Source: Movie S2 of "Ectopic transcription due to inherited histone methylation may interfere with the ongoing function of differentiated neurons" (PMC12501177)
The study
The authors examine C. elegans progeny of spr-5; met-2 double mutants, which lack an H3K4me1/2 demethylase and an H3K9 methyltransferase, and study their gene expression, embryonic lineage, nervous system and behaviour.

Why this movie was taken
It shows example food chemotaxis assays on 60 mm agar plates marked into four quadrants. Two quadrants get a spot of concentrated E. coli OP50 and two get control LB/vehicle; the paper does not say which marks in the frames are which. About 50 worms are normally placed at the centre and left for 1 h at 20 °C. There are no fluorescent markers. Five clips seem to play one after another, labelled at the bottom; caption order: (A) wild type (WT) on OP50; (B) spr-5; met-2 on HT115 bacteria (apparently control L4440 RNAi); (C) spr-5; met-2 on mes-4 RNAi; (D) WT on HT115; (E) spr-5; met-2 on lsl-1 RNAi. RNAi is fed in HT115 from the L2 larval stage and adults are assayed about 5 days later. mes-4 and lsl-1 act in germline gene expression. Frame interval and scale are not given.

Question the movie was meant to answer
Where do worms of each genotype and treatment go on the plate relative to the bacterial food?

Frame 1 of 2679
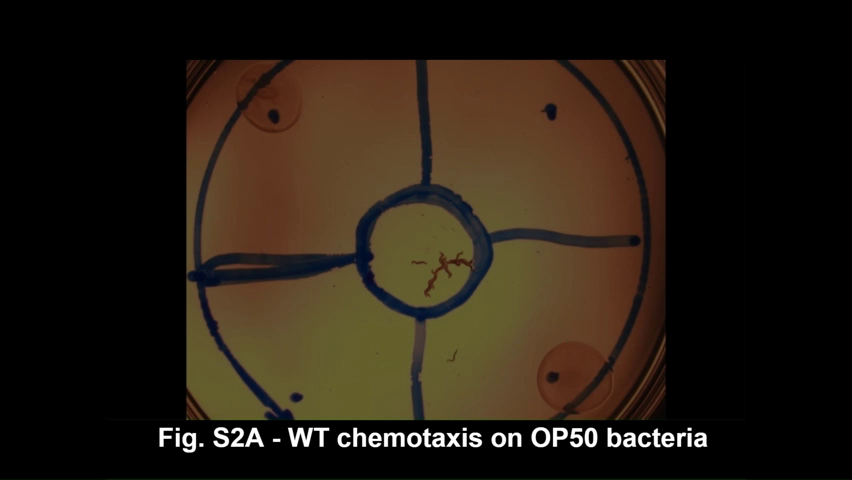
These wild-type adult C. elegans are at the start of a food search, a behaviour that tests the whole path from odour detection to movement. In other work, bacterial odours and soluble cues are detected by ciliated head neurons such as AWA, AWC and ASE. Interneurons including AIY, AIB and AIA turn changes in those cues into longer runs or more frequent turns, and motor neurons and body-wall muscle carry out the crawling. A worm that senses rising food signal suppresses reorientation and so drifts up the gradient.

The experiment asks whether this circuit still guides animals lacking SPR-5 and MET-2. These enzymes normally help clear inherited H3K4 methylation and add H3K9 methylation; without them, somatic cells can misexpress germline genes. Knockdown of mes-4 or lsl-1 tests whether that misexpression underlies any behavioural defect. Wild type sets the baseline.

Most worms are still tangled in a branching clump inside the central release ring, probably held together by residual transfer liquid, so the population has not yet dispersed. One worm lies free within the ring and another already lies outside it. Visible round spots occupy two diagonally opposite quadrants and are probably the OP50, though the marks are not identified; no worms are evident there yet.

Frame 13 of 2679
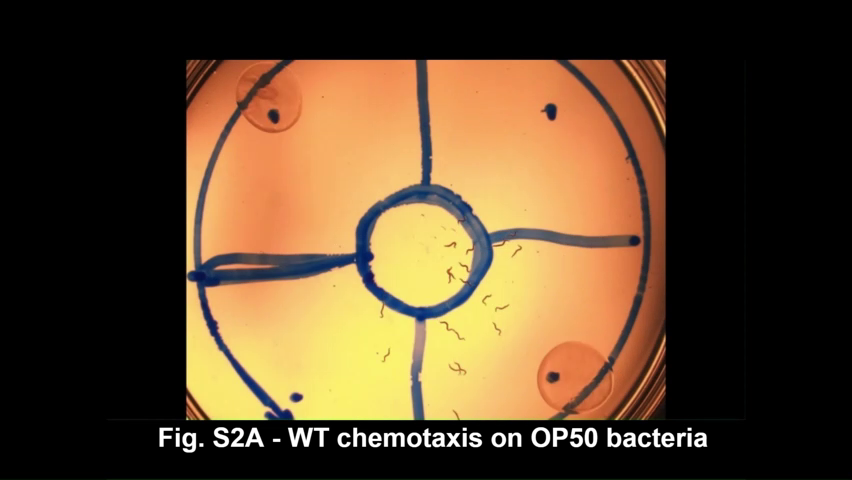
The wild-type worms have broken out of the release clump and begun to crawl independently, so the population has moved from being held together to foraging. The tangle first loosens, with several animals reaching or crossing the ring, and then only a small knot remains inside it. The bodies are bent into S-shapes, as expected when motor neurons drive alternating contraction of dorsal and ventral muscle. The positions barely change late in the interval, which probably reflects repeated video frames rather than all the worms pausing.

The spread is uneven: most escaped worms lie in or beside the quadrant with the nearer round spot, a few are in the neighbouring unspotted quadrant, and none is evident near the opposite spot. Wild-type worms may already be following a food cue, but the clump also started off-centre on that side, so simple outward crawling could give the same pattern. No worm has reached a spot, so preference is still undecided.

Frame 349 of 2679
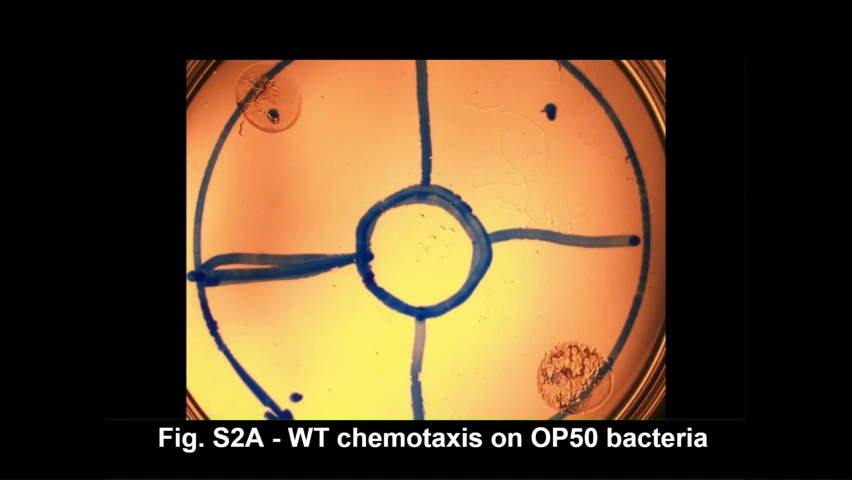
The wild-type worms find the round spots and stay there, strengthening the inference that these are the OP50. The move is fast: the first animals enter the nearer spot by about frame 21-26, and most of the population is on it by about frame 70, where its smooth surface becomes churned by crawling bodies. The worms keep changing position there, but few sit beyond its edge. In other work, dopamine released on contact with bacteria slows crawling and serotonin promotes feeding and dwelling; similar signals probably hold these animals.

One animal takes the other direction early, passing the ring and entering the opposite spot by about frame 56. A few stragglers take longer routes. They leave tracks across an unspotted quadrant without gathering at its mark, then some cross toward that opposite spot, which becomes increasingly rutted; one worm now lingers beside it. Release near one side may explain the unequal occupancy, but simple outward dispersal would not account for accumulation on the spots. The assay cannot separate long-range attraction from retention after contact, and probably reflects both.

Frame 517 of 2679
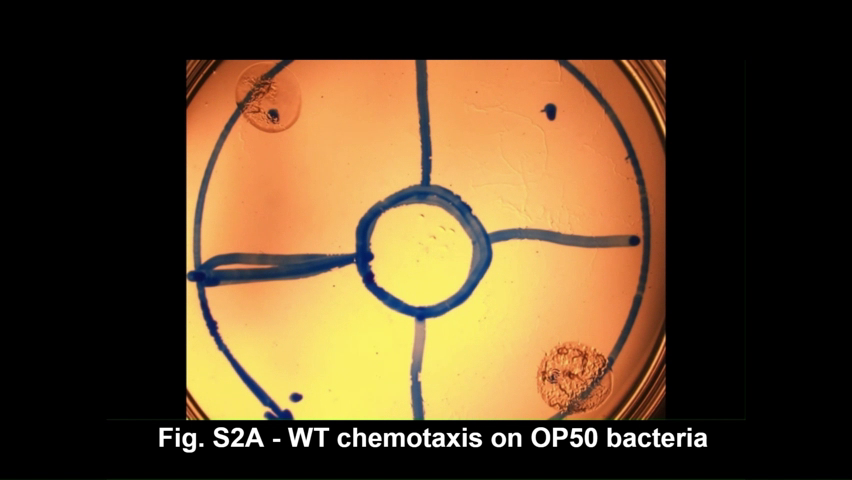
The wild-type worms have moved from searching to exploiting the food, and the distribution is now almost steady. On the nearer spot, bodies and ruts keep rearranging while the surrounding agar stays essentially empty, so the animals are still active but confined. In other work, a worm whose head leaves a bacterial lawn senses the drop in food cues and often reverses or turns back in; that probably helps keep these worms within the boundary, alongside the food-induced slowing described earlier.

The straggler beside the opposite spot crosses its edge about midway through the interval and does not visibly leave again. Tracks there continue to change, though far fewer worms occupy it. No worms are seen switching between spots, so the imbalance probably reflects which spot each animal reached first, with little later redistribution. The unspotted quadrants gain no worms, and the unchanging marks in the release ring are probably scars in the agar.

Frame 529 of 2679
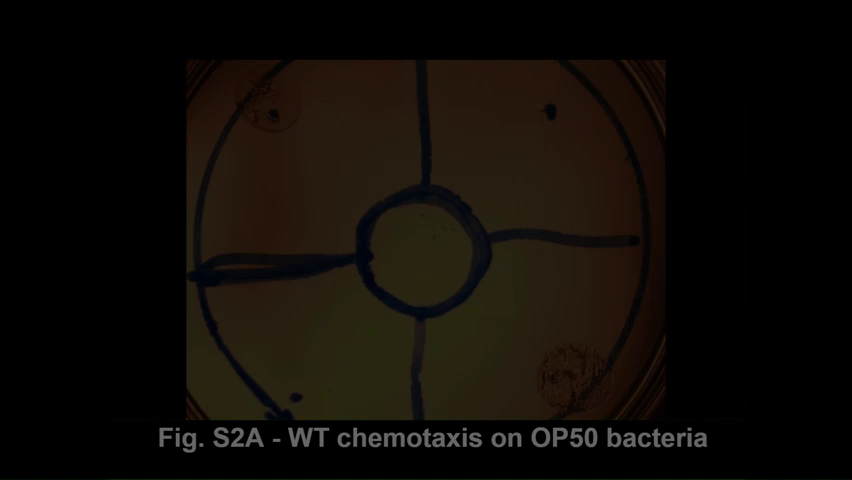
The wild-type worms do not visibly redistribute before their clip ends; the dimming is a fade-out between clips, not a change on the plate. The last clear view still shows most of the population confined to the heavily rutted nearer spot, far fewer animals on the opposite one, and none evident at the marks in the unspotted quadrants.

This endpoint is the baseline for the mutants: intact animals left the release point, reached the probable OP50 and stayed. A mutant could fall short at any of those steps, through weak crawling, poor sensing or integration of food cues, or failure to remain after contact, so the route and timing will be more informative than final position alone. The wild-type worms on HT115 will be the closer comparison for the RNAi-fed mutants, because rearing bacteria can themselves alter food preference.

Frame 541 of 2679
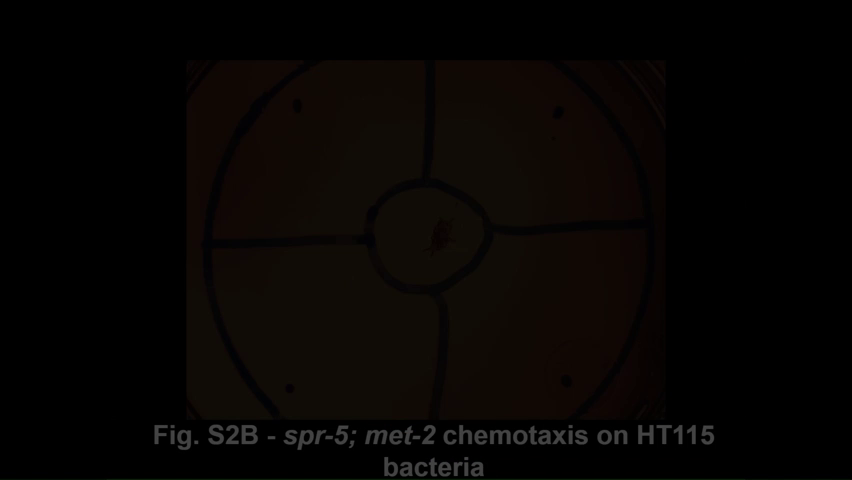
A new population is now at its starting point: spr-5; met-2 adults fed HT115, probably with control RNAi, so their inherited chromatin defect should be uncorrected. Most are still tangled in a compact clump within the release ring, with perhaps one small animal free nearby. Wild-type worms also began clumped, so this is not yet evidence of weak movement or poor food sensing.

In other work, these mutants retain H3K4 methylation that should be erased between generations, and MES-4 then helps maintain germline transcription in somatic cells, possibly including neurons. Knockdown from L2 begins after the embryonic nervous system has formed, so any later rescue would point toward ongoing misexpression disturbing neuron function rather than fixed wiring errors.

A faint round spot, probably OP50, surrounds the mark in one quadrant, and the clump sits slightly toward that side. Early drift that way would therefore be weak evidence of attraction.

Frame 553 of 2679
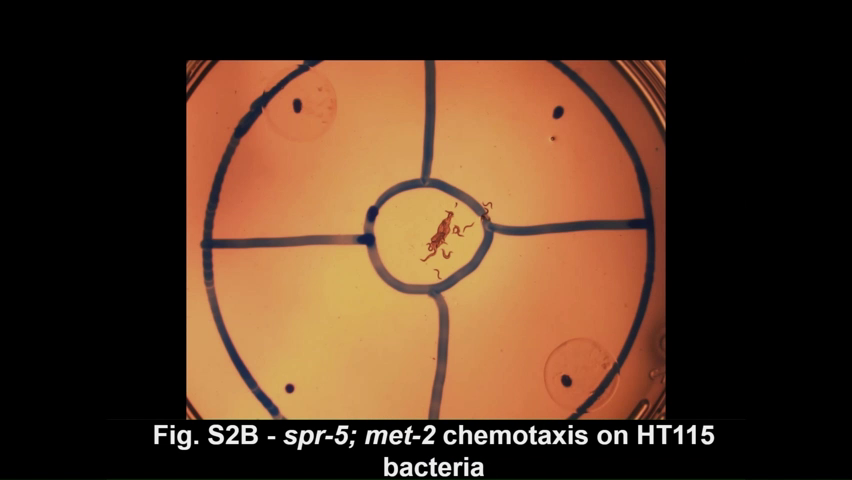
The spr-5; met-2 worms are beginning to disperse, so at least some can generate the coordinated body bends needed to crawl. Two or three work free first; several then lie loose around the clump with curved or S-shaped bodies, and a small group reaches the ring and begins to cross it. The positions then barely change, probably because video frames repeat.

Most of the mutants remain tangled, whereas wild type had only a small knot left at a similar point in its clip. That could reflect a weaker drive to leave or slower movement, but a wetter or denser transfer, or different time-lapse timing, would look the same.

The first worms out head toward the nearest part of the ring, beside an unspotted quadrant, so no food bias is evident. A second round spot is now clear in the diagonally opposite quadrant, so the earlier note's single spot was incomplete; neither spot has been reached.

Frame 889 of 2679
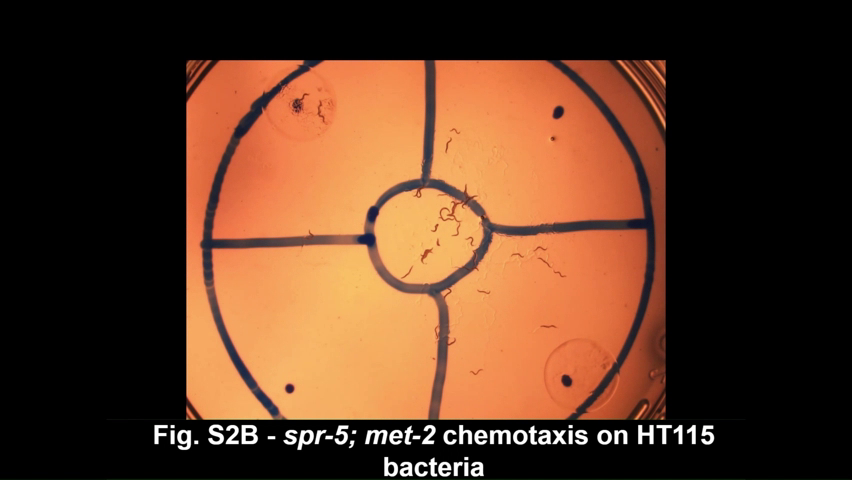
The spr-5; met-2 population disperses but mostly fails to reach food. At a similar point in its clip, wild type had largely gathered on a spot; here only about three mutants are on one probable OP50 spot, none is evident on the other, and most remain in or around the release ring.

The first escapees scatter into all four quadrants. One or two reach food early and a few remain there, shifting position, so some mutants can travel and probably stay after contact. The clump then unravels slowly, yet many freed animals linger nearby and leave tangled tracks. Delayed release therefore cannot explain the whole deficit.

Such local wandering would fit weak food-guided suppression of turns, but slow crawling is also possible: one worm beside an unspotted quadrant seems to make little net progress. Germline misexpression in sensory neurons or interneurons could cause this, though muscle or general health could contribute, and time-lapse rates may differ between clips.

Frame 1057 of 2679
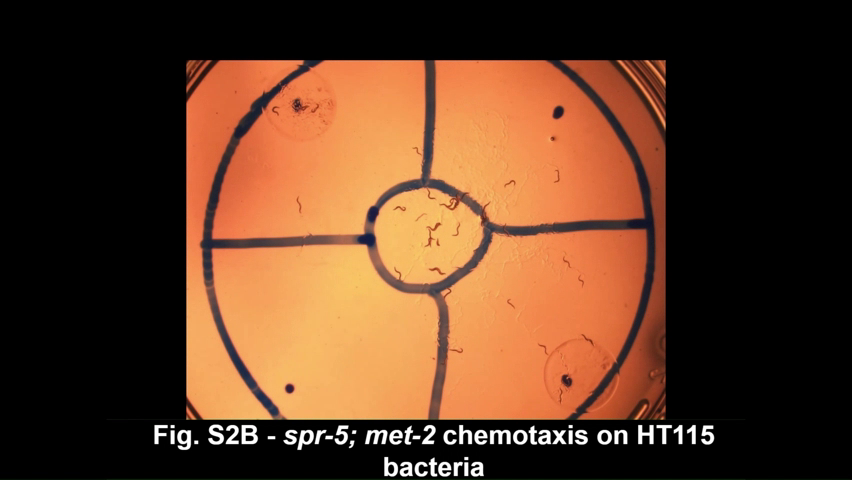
The spr-5; met-2 worms keep dispersing, but their food search remains slow and inefficient. A second probable OP50 spot has now been reached: around frames 956-976 one mutant crosses the edge and crawls about three body lengths to the mark in roughly 20 frames, then stays. Two others get to the same edge and almost stop. One lies across the boundary and shifts only about a body length over some 100 frames; the other approaches, then sits just outside for the last 50 or so. Reaching the edge suggests some food guidance survives, although outward wandering and a nearby spot could give the same pattern. On the diagonally opposite spot about three worms persist, so retention after contact may be largely intact.

These stalls at the very edge of food strengthen slow locomotion as part of the deficit, because long-range orientation is no longer needed there. Several worms near the centre also barely change position or posture, so poor motor drive, muscle weakness or ill health is plausible alongside faulty sensing. Still, a wild-type worm also lingered beside a spot, and other mutants roam the adjacent unspotted quadrant without converging on food. At a similar point, wild type had already settled, whereas many mutants remain in or around the release ring.

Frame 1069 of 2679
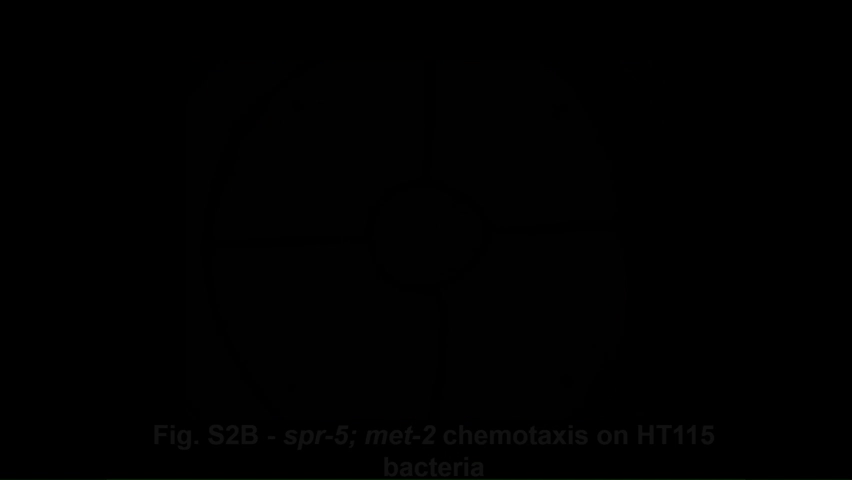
The spr-5; met-2 population ends its clip largely undistributed to food. The darkening is a fade-out, not a change on the plate, and the last readable views still show many animals in or around the release ring, with only a few on each probable OP50 spot.

Individual worms differ sharply in movement. While many near the centre barely shift, one crawls several steps farther into a spotted quadrant, and another in the neighbouring unspotted quadrant heads back toward the centre. One on a spot moves to its edge, but whether it leaves cannot be seen. Slow crawling is therefore not uniform; in mobile animals, poor orientation may add to the deficit. Variable germline misexpression between individuals could probably produce such uneven severity, though health or age differences could too.

Compared with wild type, the main failure is reaching food within the clip. The knockdown clips can test whether reducing MES-4 or LSL-1 restores that step, provided clip durations match.

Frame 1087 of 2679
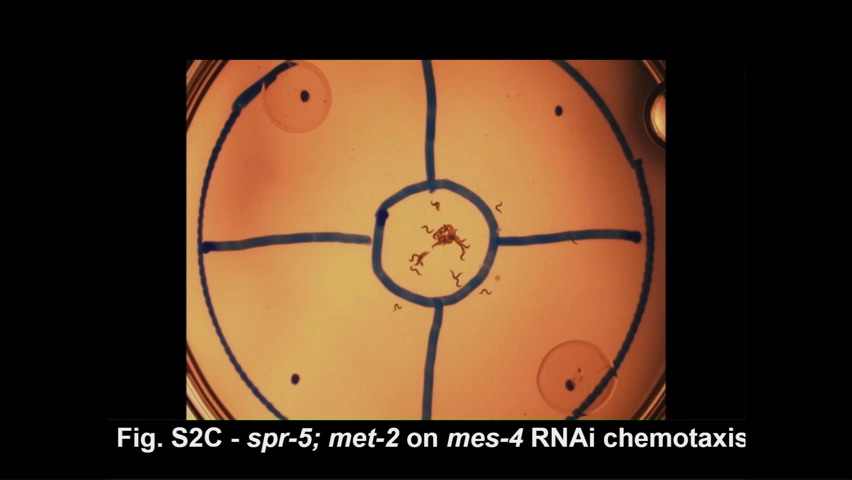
A new population begins the food search: spr-5; met-2 adults whose MES-4 has been knocked down since L2. In other work, MES-4 places H3K36 methylation that keeps germline genes marked as active, so its loss should weaken the ectopic germline transcription these mutants inherit.

These worms start in a central clump like the earlier groups, but it loosens quickly. Two or three reach the ring first and one is already outside. Then the clump shrinks, several animals with curved or S-shaped bodies lie loose in the ring, and about four are beyond it. The uncorrected mutants were still mostly tangled early in their clip, so body-bend drive may be better here, though a drier transfer or different time-lapse rate could do the same.

The escapees head toward both spotted and unspotted quadrants, so they show dispersal, not yet food guidance. Small marks in one probable OP50 spot were there before any visible arrival, so they are not counted as worms reaching food.

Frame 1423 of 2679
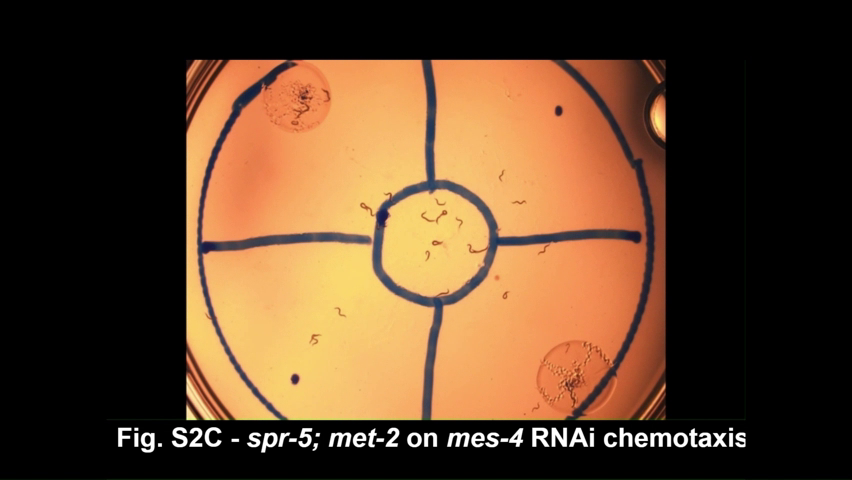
The mes-4 RNAi spr-5; met-2 worms reach food more effectively than the uncorrected mutants, which had about three animals on one spot and none on the other at a similar point. Here tracks and bodies build up on one probable OP50 spot first and then on the diagonally opposite one, and both keep gaining ruts. The clump unravels gradually until its last animals separate.

A group also wanders to the mark in an unspotted quadrant but thins out without settling, while spot occupancy grows. Wandering alone would not produce that difference, so food sensing and retention on contact are probably both working.

Rescue looks partial: about ten worms remain in the ring and others roam nearby, whereas wild type had mostly settled by this point. Because knockdown began after embryogenesis, improvement fits MES-4-dependent germline misexpression continuing to impair neurons that are otherwise usable. Better motility or general health, or mismatched time-lapse rates, could also contribute.

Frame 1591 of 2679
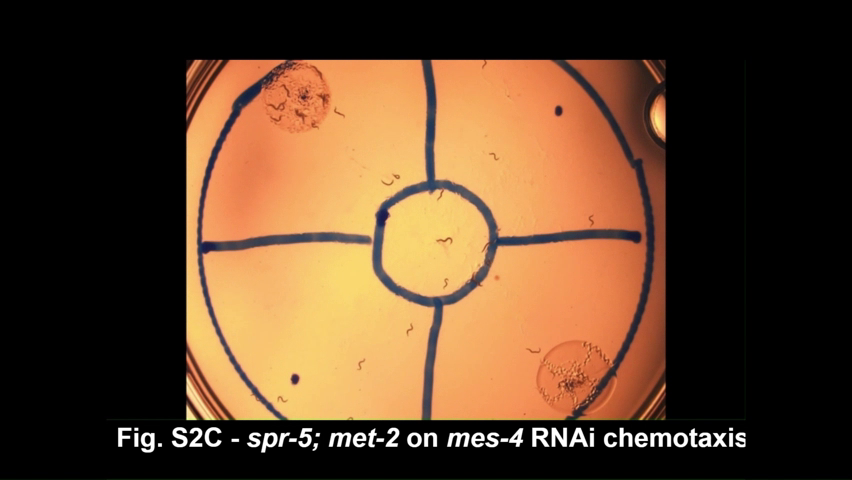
The mes-4 RNAi spr-5; met-2 worms keep converting dispersal into food finding, mainly at one probable OP50 spot. The ring drops from about ten animals to roughly half that, while several travel in a loose line toward this spot. Bodies on it rise from about four to nine or ten, and ruts spread over nearly its whole surface, as expected if food contact slows and holds them. By contrast, worms near the mark in one unspotted quadrant move on rather than gather, so retention appears food-specific.

The opposite spot gains one more loop of ruts early in the interval, cut by an animal already on it, and then changes little, although one worm now nears its edge. Its earlier growth has therefore stalled, perhaps because few animals head that way.

Rescue still looks incomplete: one worm near the centre keeps changing posture with little net progress, and others wander the unspotted quadrants. RNAi probably reduces MES-4 unevenly between animals, leaving some with disturbed neurons or poor motility, but variable health would look similar.

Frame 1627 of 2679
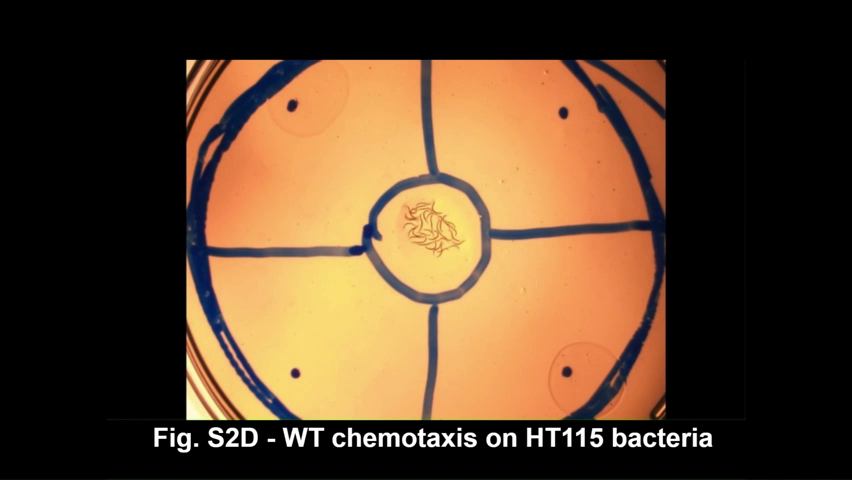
The mes-4 RNAi worms end their clip still split between animals held on food and animals wandering. The more heavily rutted probable OP50 spot keeps its occupants, the worm beside the opposite spot does not visibly enter, and two animals near an unspotted quadrant's mark move out past the boundary line toward the plate wall. These strays can crawl well, so their failure to reach food probably reflects poor orientation more than weak muscle.

Wild-type worms reared on HT115 now start their search. With SPR-5 and MET-2 intact, they show what the RNAi feeding strain does on its own: in other work, HT115 contains more vitamin B12 than OP50 [PMC13232490], and past diet can shift food choice. The worms are all still confined inside the ring in what is probably a drop of transfer liquid. There they take the shallow C-shaped bends of swimming rather than the S-shapes of crawling, and they slide past one another, so they are active but cannot yet leave. They start near the ring's centre, between two faint, unrutted spots, so a later drift should be less biased by starting position than in the first wild-type clip.

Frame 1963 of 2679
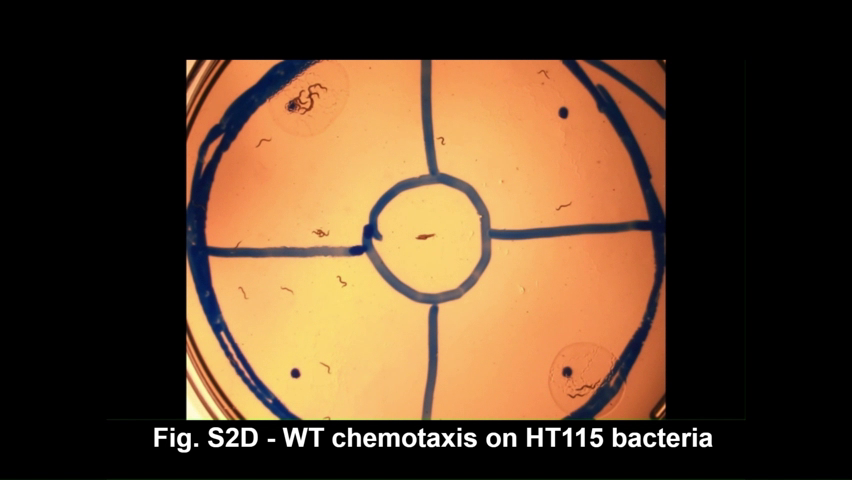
Wild-type worms reared on HT115 find food on both sides, but later and less completely than the OP50-fed worms had by a similar point. Part of this lag is a late start: they stay penned in the transfer liquid until about frame 1656, then stream out as it recedes. Once crawling, they leave well. The clump is a small knot by about frame 1740, whereas the uncorrected mutants lingered in the ring, so HT115 feeding alone does not explain the mutants' poor dispersal.

The first escapees go out one side of the ring into a spotted and an unspotted quadrant alike, despite the central start, so this early direction is not clearly food-guided and may follow the side where the liquid opened. Food then sorts them: worms reach the spot on that side from about frame 1736 and accumulate, while others enter the opposite spot more than 100 frames later and leave tracks. A group passing the mark in the unspotted quadrant thins out instead, consistent with retention by bacteria.

About ten worms still roam. Even from the moment they crawl free, the first food contact takes roughly 80 frames, against about 20 in the OP50 clip. HT115 experience may weaken attraction to OP50, but plate variation could too. Fewer worms are visible than at the start; some probably overlap or lie outside the view.

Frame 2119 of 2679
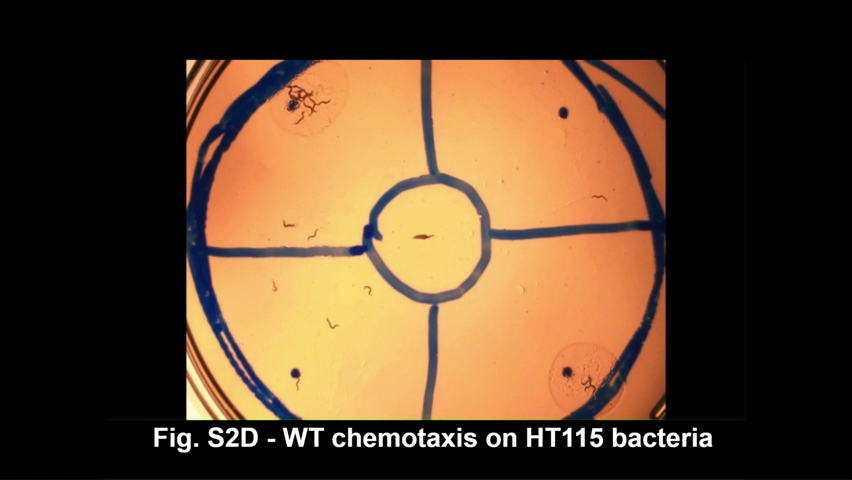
The HT115-reared wild-type worms continue to convert slowly from roaming to feeding. One approaching animal crosses onto the more heavily occupied probable OP50 spot early in the interval. The animals there keep rearranging without visibly leaving, and the few on the opposite spot also shift position but stay within its edge. Food contact therefore still holds worms reared on HT115, so their slower gathering lies more in the search.

The roamers differ in movement. One crawls steadily through an unspotted quadrant and out of view, while another there makes little progress. Two worms tangled beside the ring stretch out and separate but stay nearby. Mutual contact may have delayed them, so slow progress in the mutants need not always mean a motor defect. In the other unspotted quadrant, worms wander without gathering at its mark, although one is now beside it.

The small knot in the ring is the last of the release clump. Its animals still twitch a tip now and then but do not crawl off, and their movement fades through the interval, so they are probably stuck together, injured or dying. Even a wild-type population thus leaves a few animals at the centre.

